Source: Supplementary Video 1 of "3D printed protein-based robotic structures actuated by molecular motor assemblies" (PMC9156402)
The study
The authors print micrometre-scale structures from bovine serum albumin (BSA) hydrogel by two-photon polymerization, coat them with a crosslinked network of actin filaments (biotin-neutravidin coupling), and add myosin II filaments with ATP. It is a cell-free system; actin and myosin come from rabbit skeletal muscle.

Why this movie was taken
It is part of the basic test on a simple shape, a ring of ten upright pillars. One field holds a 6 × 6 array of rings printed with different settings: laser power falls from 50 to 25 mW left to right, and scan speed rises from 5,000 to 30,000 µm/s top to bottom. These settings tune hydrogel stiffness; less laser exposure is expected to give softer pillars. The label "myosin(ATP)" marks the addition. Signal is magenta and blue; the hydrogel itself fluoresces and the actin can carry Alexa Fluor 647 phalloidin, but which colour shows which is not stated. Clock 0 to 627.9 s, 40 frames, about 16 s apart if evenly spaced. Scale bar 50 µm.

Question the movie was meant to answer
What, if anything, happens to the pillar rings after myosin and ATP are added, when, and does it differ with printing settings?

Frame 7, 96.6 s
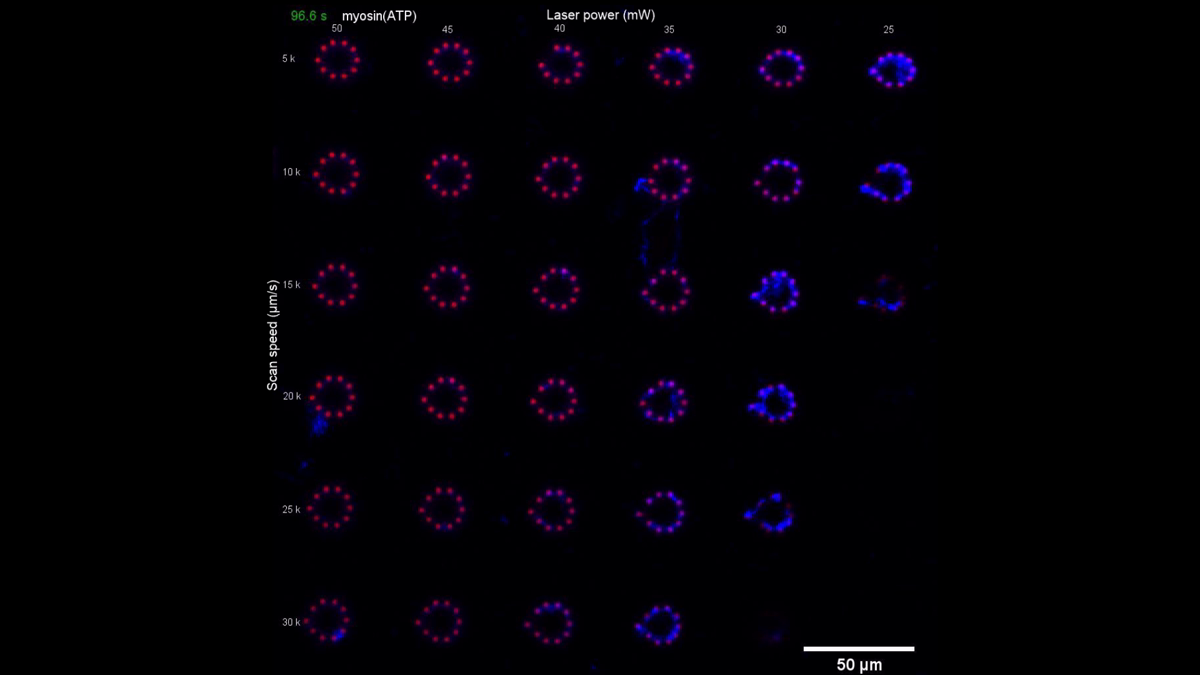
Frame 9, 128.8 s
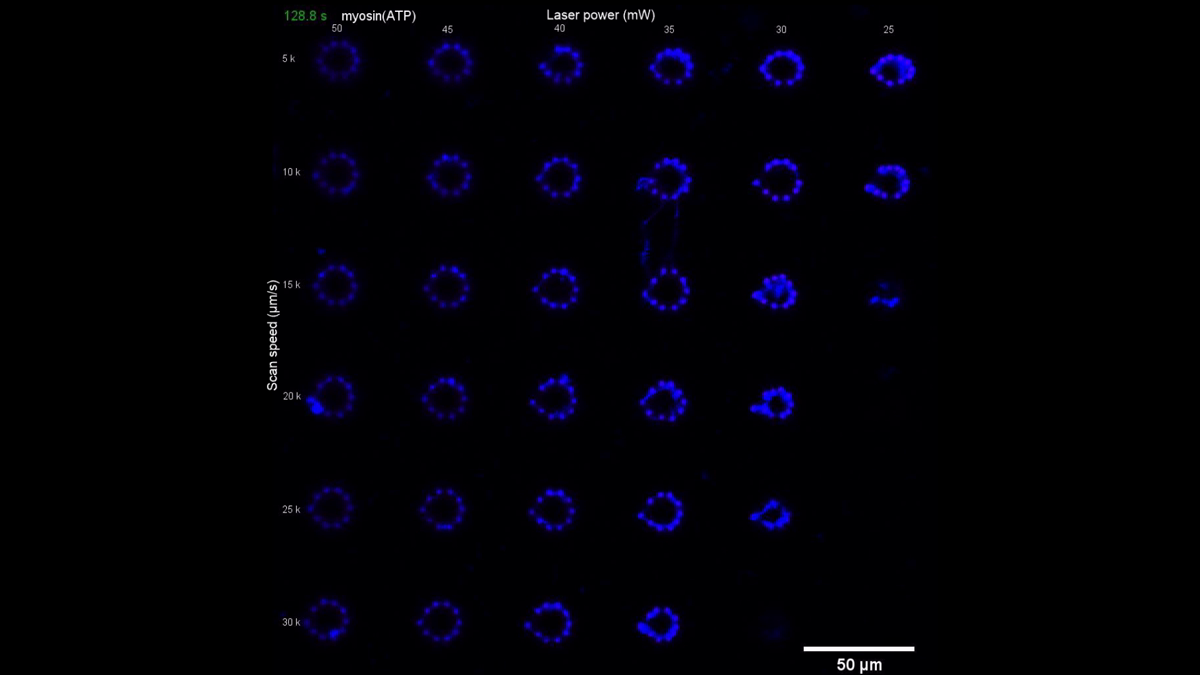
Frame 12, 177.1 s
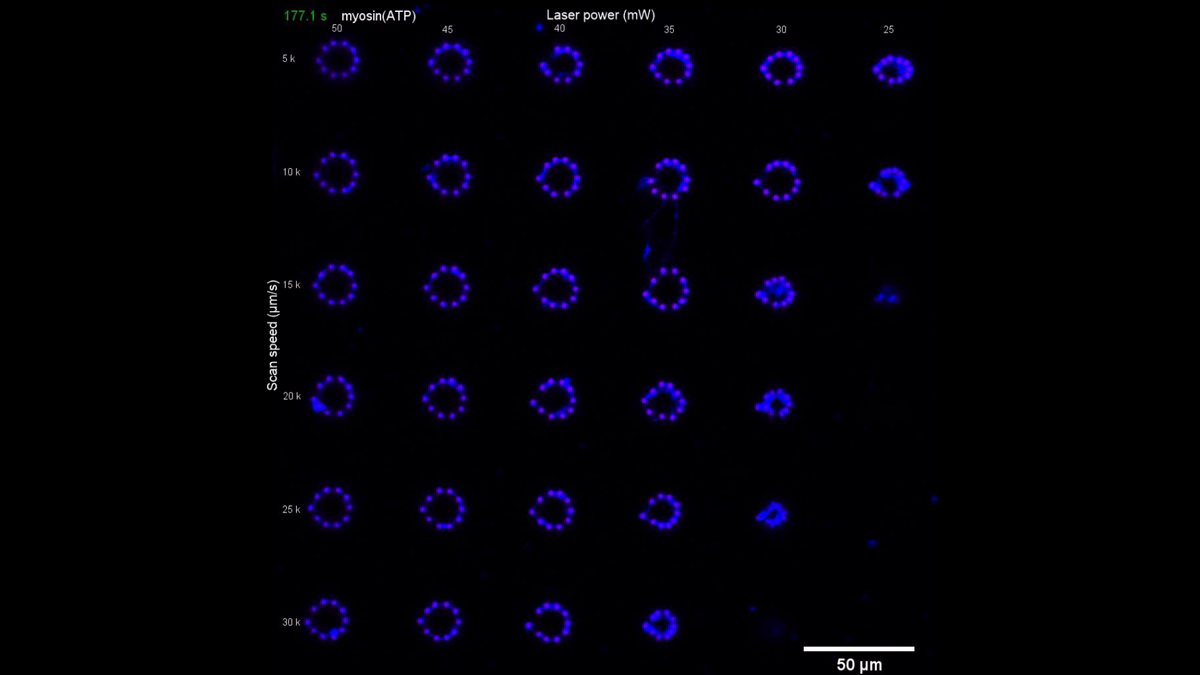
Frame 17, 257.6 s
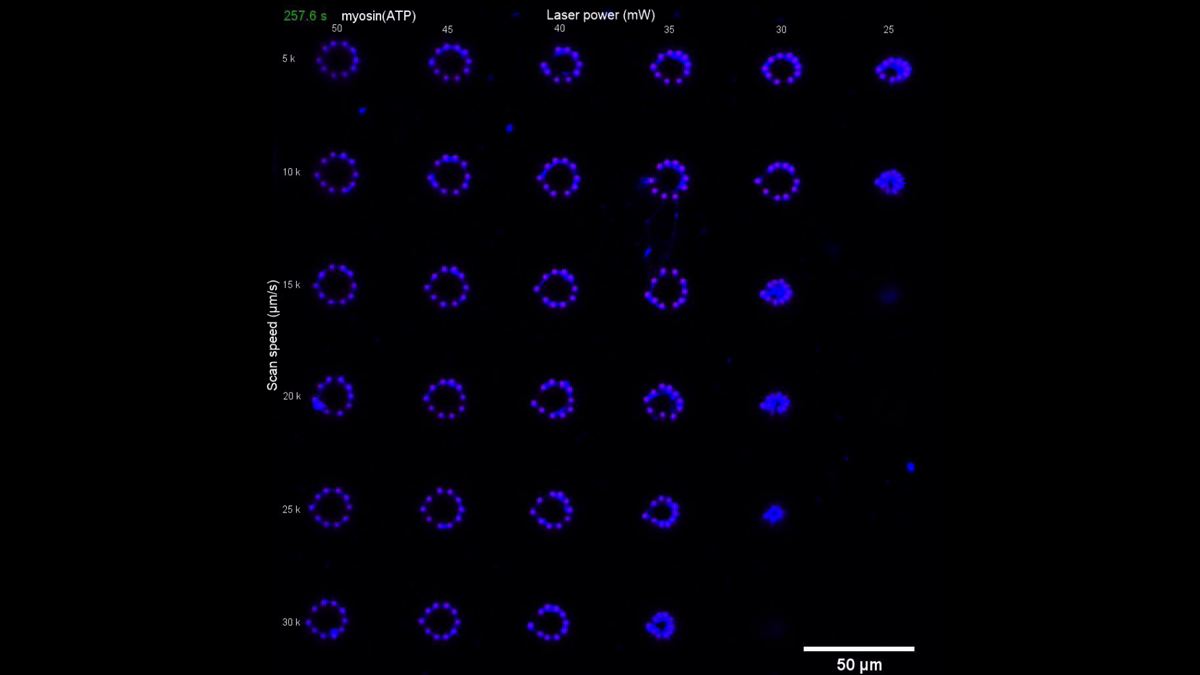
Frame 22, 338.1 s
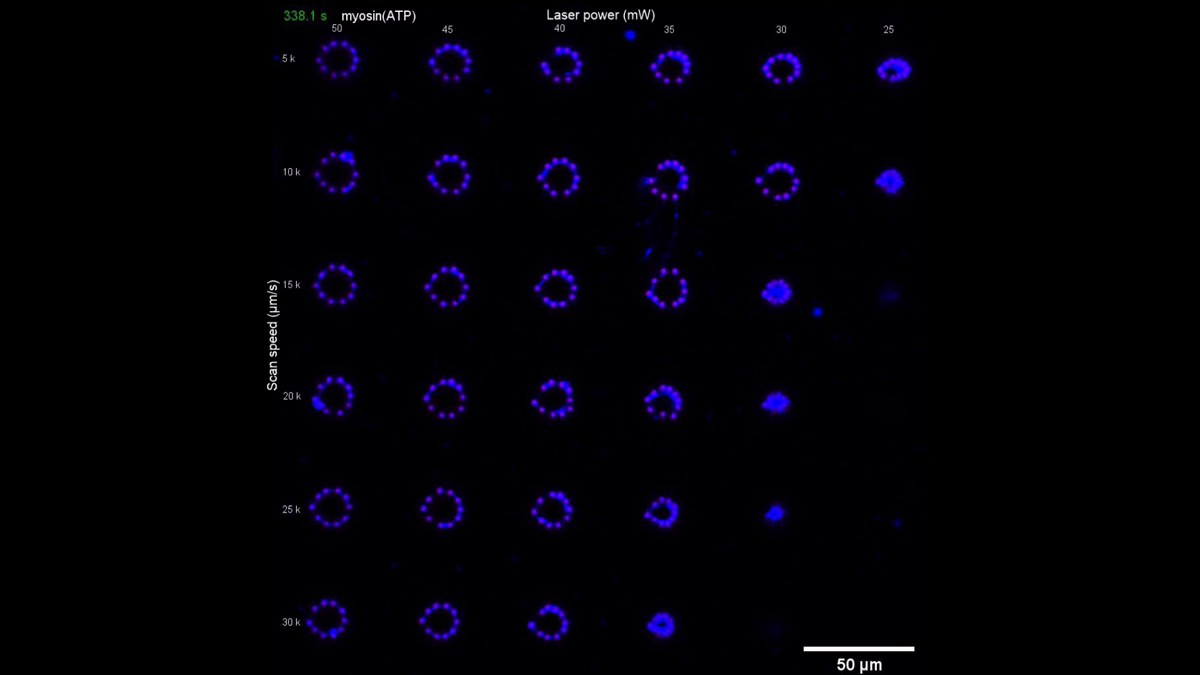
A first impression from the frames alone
Rings contract as separate actin-bridged arcs, and poorly bridged gaps open instead of closing. The frames show presumed actin filling an arc of pillars while pillars elsewhere in the same ring stay separate. The 35 mW, 20,000 µm/s ring ends as a thick crescent plus isolated pillars, and the 40 mW, 20,000 µm/s ring keeps gaps on its unbridged side. The earlier measurements found shorter final gaps where more actin lay between neighbours at 177 s, and at least one widened gap in 13 of 20 rings. A uniformly contractile ring should shorten every gap. Inference: the coat behaves as a chain of local links in a tug-of-war, where early differences in bridging decide which gaps close and which open. Ring diameter would then underestimate local force and mix stiffness with connectivity.

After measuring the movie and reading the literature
Pillar rings pull into arcs, opening some gaps
In 18 of 24 motor-driven rings of ten tiny pillars, neighbours were drawn together while at least one other gap in the same ring widened, and the presumed actin seen between pillars soon after the motors arrived, but not measurably before, forecast which gaps would close.

The movie shows rings of ten protein pillars bending after myosin and ATP arrive. The first reader proposed that rings close as separate actin-joined arcs while other gaps open, and that early bridging decides which.

What cannot be shown comes first. Nobody cut a bridge, so cause is untested. All data are from one field. And the stronger form of the claim, that the coat before addition sets the outcome, failed: bridging in frames 1-5 does not predict (-0.09).

The opening is real. In 18 of 24 trackable rings at least one gap widened by more than 0.3 um, against noise near 0.05 um. It is not just the focus disturbance, since 17 of 24 rings had a gap open that much after frame 10. In 22 of 22 opened gaps the pillars moved apart sideways. Two of the four highlighted rings do not show it: 35 mW/25k closes every gap and 40 mW/25k opens none above threshold. There is no trend with laser power.

Bridging just after addition does predict. Blue signal between pillars at frame 10 forecasts later change with current gap and position controlled (partial r = -0.48), with that sign in 24 of 24 rings against 15 of 24 for red. Of the weakest-bridged gaps 18 of 72 finally opened, of the strongest 1 of 72. The refuter, brightening only because pillars have met, is therefore insufficient, though bright actin may still be a sign of pulling rather than its cause.

The pattern of winners thus seems to form as myosin arrives. But a lasting drop in red peak suggests a changed plane, and the network sits mainly at the tips, so an unseen earlier pattern remains possible. Part of the pattern is shared: 12 of 22 opened gaps sit in two lower-left positions; without them the contrast is 7 of 45 against 1 of 66.

The source paper already reports holes, asymmetric contraction and clusters at wider spacing, larger diameter or without crosslinker, and one cluster at 5 um spacing for a single soft setting. Its projected array looks more even, but tip gaps cannot be read there. What is left as new is opening in the standard ring and its gap-level prediction. The nearest analogue outside it is a tug-of-war among sarcomeres on stiff gels. I call it a new case of a known kind.

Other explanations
1. Actin brightens only because pillars have met (the reader's refuter). About 10% as the whole story. For: end-state bridge correlates most strongly (-0.74). Against: frame 10 bridge predicts later change with current gap, change so far and red midpoint controlled.

2. Brightness is an early sign of the same local pulling, not its cause. About 50%; compatible with the best explanation and not separable here. For: pre-addition bridging does not predict; reverse effects are weak but not zero (-0.14, -0.16). Against: closure so far does not predict future closure (about 0.1).

3. Shared direction from printing, flow or optics. A real contributor, 16% of variance. For: 12 of 22 opened gaps lie in two of ten positions; the pillar near 183 degrees sits about 1-2 um outward in most rings; upper-right gaps brighten relative to lower-left after addition. Against as sole cause: r stays -0.48 with position removed, and the contrast remains without those positions (7/45 against 1/66). Its source is unknown.

4. Focus step on tilted pillars. Under 10% as main cause. For: blurred frames 8-9, lower red peak, ring radius 8.69 to 8.47 um across the step in 50-45 mW rings. Against: 20 gaps in 17 of 24 rings opened after frame 10 with stable red width.

5. Off-centre pull by a central meshwork. About 15%. For: the authors assign contraction to the spanning central network. Against (geometry, inference): equal pull to one inner point closes neighbours and would not give tangential separation in 22 of 22 opened gaps.

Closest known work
NEAREST: PMC9156402 (source; passages, figures and supplement opened). Same rings, holes, asymmetric contraction, cluster counts. What is left as new: gaps that widen in the standard d = 5 um ring, followed over time in 18 of 24 rings, and the gap-level prediction from bridging seen just after, not before, addition.

PMC13574337 (passages opened): sarcomeres in heart cells on stiffer gels compete in a tug-of-war; average contraction falls about 75% while individual shortening falls about 30%, and some units stretch beyond rest. Same: local competition hidden by an average, not mainly static structure. Differs: living cells, linear chains, repeated beats.

PMC5067607 (passages opened): boundary force balance and attachment steer contraction of reconstituted gels. Differs: no elastic pillars or gap-level prediction.

PMC5007339 (passages opened): disordered actomyosin sheets contract cooperatively; early flow is equally radial and tangential, and myosin itself may supply connectivity. Differs: no discrete anchors.

PMC3996625 (title and opening only): symmetry breaking in reconstituted cortices.

PMC4959279 could not be opened: a lead only.

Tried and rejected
- Initial gap width as predictor: r = 0.055, p = 0.43.
- Pre-addition bridge: -0.09 with position controlled; expected sign in 17 of 24 rings, 7 of 12 stiff ones. Without position control a weak association appears (-0.146, p = 0.03). Frame 6, the first labelled frame, gives -0.15 (-0.31 to -0.01), too weak to rely on.
- Red placebo at frame 10: -0.08, 15 of 24 rings.
- Subtracting modelled pillar blur: association survives at frames 10-12 (-0.33 to -0.37 with gap controls), but the fitted blur width hit its 4 px limit at frames 7-17, so this is rough.
- Frame 17 bridge does not predict the remaining change (-0.06 with gap controls).
- Stiffness dependence of opening: by laser power 5/6, 4/6, 3/5, 4/5, 2/2, no trend; against mean closing rho = -0.22, p = 0.29. My earlier idea that softness removes opening is dropped beyond the fact that 35 mW/25k closes every gap.
- SD/mean against mean closing (rho = -0.76) is partly built in; SD against mean is rho = 0.30, p = 0.16.
- Exceptions: four of 22 opened gaps were bridged at rank 5, 5, 6 and 9 of 10 at frame 10.
- 25 mW, 30 mW/15k and softer, 35 mW/30k and 40 mW/5k rings were left out (merged, lost or not all ten found), so the softest are not represented.
- A check failed on a syntax error and gave nothing.

